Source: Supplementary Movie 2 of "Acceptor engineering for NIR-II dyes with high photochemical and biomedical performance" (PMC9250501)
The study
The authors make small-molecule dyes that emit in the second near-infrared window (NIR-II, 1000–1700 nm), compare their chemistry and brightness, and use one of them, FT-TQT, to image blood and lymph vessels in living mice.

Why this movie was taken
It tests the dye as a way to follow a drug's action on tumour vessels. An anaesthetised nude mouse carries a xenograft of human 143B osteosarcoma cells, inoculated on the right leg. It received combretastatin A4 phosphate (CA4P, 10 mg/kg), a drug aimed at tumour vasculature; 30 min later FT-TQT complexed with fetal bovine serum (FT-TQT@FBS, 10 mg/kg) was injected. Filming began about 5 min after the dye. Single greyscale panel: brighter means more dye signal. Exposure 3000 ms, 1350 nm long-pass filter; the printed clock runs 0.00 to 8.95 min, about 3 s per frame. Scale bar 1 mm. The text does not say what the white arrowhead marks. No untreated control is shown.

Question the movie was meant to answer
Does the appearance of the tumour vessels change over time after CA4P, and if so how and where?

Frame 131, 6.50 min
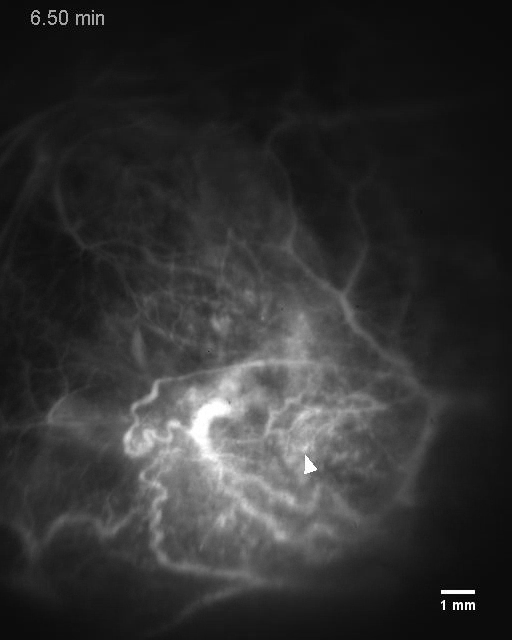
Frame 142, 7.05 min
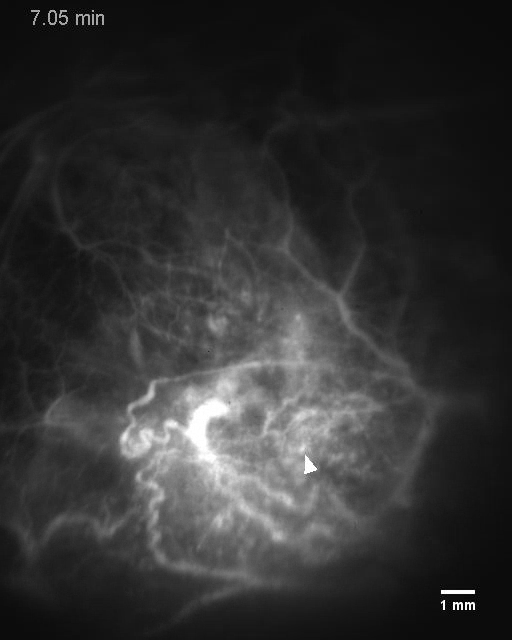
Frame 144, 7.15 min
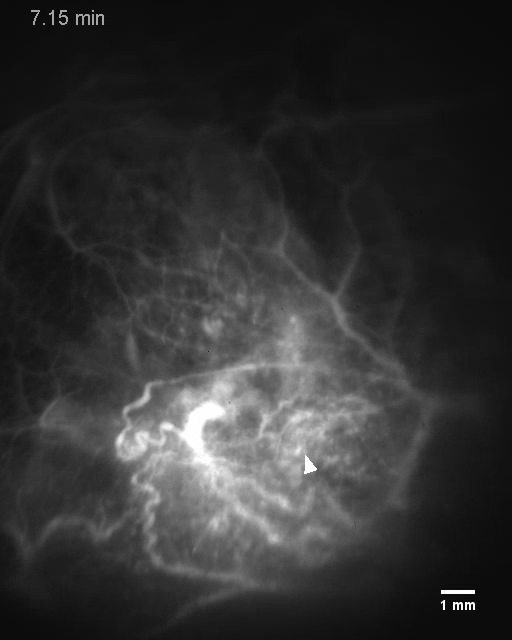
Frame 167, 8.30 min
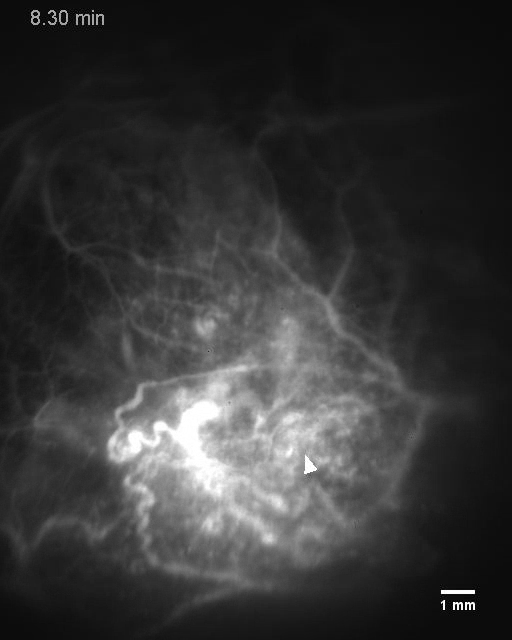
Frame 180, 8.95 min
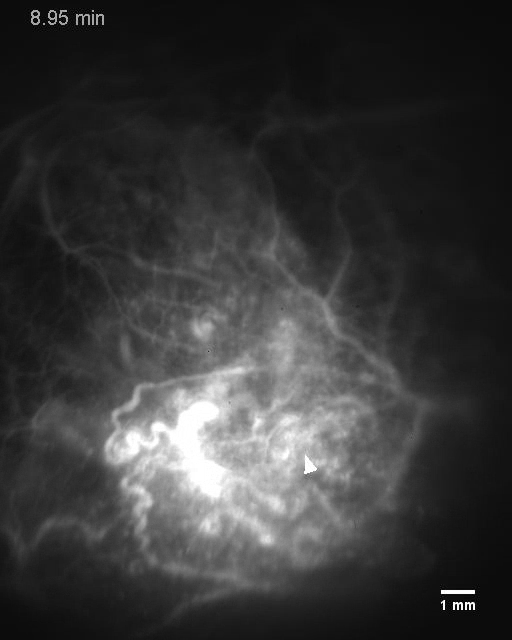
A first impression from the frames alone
The late bright patch at the trunk base fills as a mottled, frayed brush before it merges, so it may be a small-vessel bed filling rather than a single leak. Seen: from about 7.4 min the patch is streaky, with a ragged fringe of fine strands fanning from the trunk base; it becomes one saturated area only at the end. Fine striae already radiate from this part of the trunk at about 5.6 to 6.6 min. Known: an albumin-sized tracer diffuses roughly 0.1 to 0.2 mm in tissue in a minute and a half, so diffusion from one hole would not cover about 0.8 by 1 mm in that time. Inference: many small vessels filling or distending together, many leak points, or pressure-driven bleeding fit better than diffusion from one breach. The final notes leaned toward leakage because the patch outgrew any vessel outline; its internal texture weakens that. Saturation hides the end state.

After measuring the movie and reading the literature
Late bright patch is mottled, cause undecided
In one drug-treated mouse tumour, the bright patch that forms late at the base of the main vessel brightens unevenly rather than as one smooth spot, but so does the tissue around it, and the movie cannot tell small vessels filling from dye leaking at many points.

The deciding tests, a very large tracer beside a small one, unsaturated raw data and histology, cannot be run here. What follows concerns one patch in one treated tumour.

The bright region at the base of the main trunk does form unevenly. After drift is removed its late pattern repeats from frame to frame, its increments stand above noise, and it saturates in islands before merging. It reaches about 0.83 mm2 and is fully clipped at frame 180; little can be read after about frame 163. So far the first reader is right.

The unevenness is not peculiar to the patch. Three neighbouring areas brighten with similar patchiness and persistence, and local contrast is about the same. Overall gain is 1.57 in the patch and 1.30-1.47 around it: part of its prominence is that it began bright and met the display ceiling.

Are strands filling? From frame 111 to 159 the mean climbs from 158 to 224 while absolute texture stays at 9.4 grey, and new light does not follow existing strands. That resembles haze. Against this, late-defined strands gained slightly more than gaps, display compression might flatten contrast, and fringe texture that cannot be matched to frames 3-61 is present by frame 96, as vessel filling predicts. The core layout does match frame 3. Capillaries are too fine to resolve, so a bed filling could itself look like haze.

The diffusion argument does little work. The area brightens gradually from about frame 91, and the late fast growth is a threshold effect: one front jumps 1.36 mm in 18 s. The largest increments do move from trunk tip outward, without a smooth edge. One point source fits poorly; many leaks and vessel filling both fit.

The paper reports progressive blurring, attributes it to the drug, and shows the patch at 27 min without comment. Its PBS control also gains a haze at the trunk junction by 26-35 min, so a drug cause is unproven for the patch. CA4P opens endothelial junctions in culture within minutes, and a related drug constricts arterioles and traps blood; either could give this picture.

I lean to many-site dye accumulation outside vessels (about 45%) over small-vessel filling (about 35%). The texture is seen; its cause is not tested. Interest is low.

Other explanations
1) Small-vessel bed filling or congesting, about 35%. For: fringe texture emerges between frames 61 and 96 and persists to 150; late-defined strands gain a little more than gaps; trunk and coiled vessel brighten in the same minutes; a related drug traps red cells in drainage vessels (PMC2394288). Against: no rise in strand contrast from frame 111 to 159; no more strand-like than neighbours.
2) Pressure-driven bleeding or one dominant breach, about 10%. For: largest increments move from trunk tip outward. Against: uneven increments, no smooth edge; the related drug showed no haemorrhage at 2-2.5 h.
3) Mainly optical or general tumour brightening, about 10%. For: frames 92 to 161 gain is 1.57 in the patch but also 1.46, 1.30 and 1.47 in 3 neighbours, so the patch is only modestly special and stands out partly because it started bright and hits the display ceiling; tissue drifts about 32 px. Against: it still has the largest gain of the four.
Diffusion argument: the area was already slowly brightening from about frame 91 and its late apparent speed is a threshold effect, so the argument weakens a single point source but does not separate leakage at many points from filling.

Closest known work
Nearest: PMC9250501 (opened), the same recording: reports progressive blurring and shows the patch at 27 min. Left as new: only that the patch brightens unevenly and its fringe texture appears at 3-5 min; no mechanism.
PMC2394288 (opened): combretastatin derivative AC7700 at 10 mg/kg in rats; arterioles constrict, tumour flow stops by 30 min, red cells trapped in drainage vessels, no haemorrhage. Same: acute constriction and congestion. Differs: drug, species, no brightening patch in the passages read.
PMC7303175 (opened): CA4P disrupts junctions and raises monolayer permeability within minutes; cell culture.
PMC5707050 (opened): junction disruption makes vessels prone to haemorrhage and shutdown; no minute-scale patch imaging in the passages read.
PMC9454770 (opened): a related agent gives congestion and haemorrhage in histology at 24 h.

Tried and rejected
My first draft called the fringe lines old; a displacement-tolerant test against 40 nulls contradicted this for the fringe before frame 96 and supported it only for the patch core. Fixed-threshold fronts: saturation sweep. Nonrigid flow: correlations 0.56-0.70 before frame 139, so long-interval slopes were dropped as evidence. Increment correlation of 0.89 dropped because windows overlapped in time; non-overlapping windows give 0.56, no higher than neighbours. My statement that the patch rises much faster than neighbours was narrowed to gain 1.57 against 1.30-1.47. Movie 1 brightness rejected as a late control, since it ends at 100 s. Literature searches and a search for a published correction found no closer match.

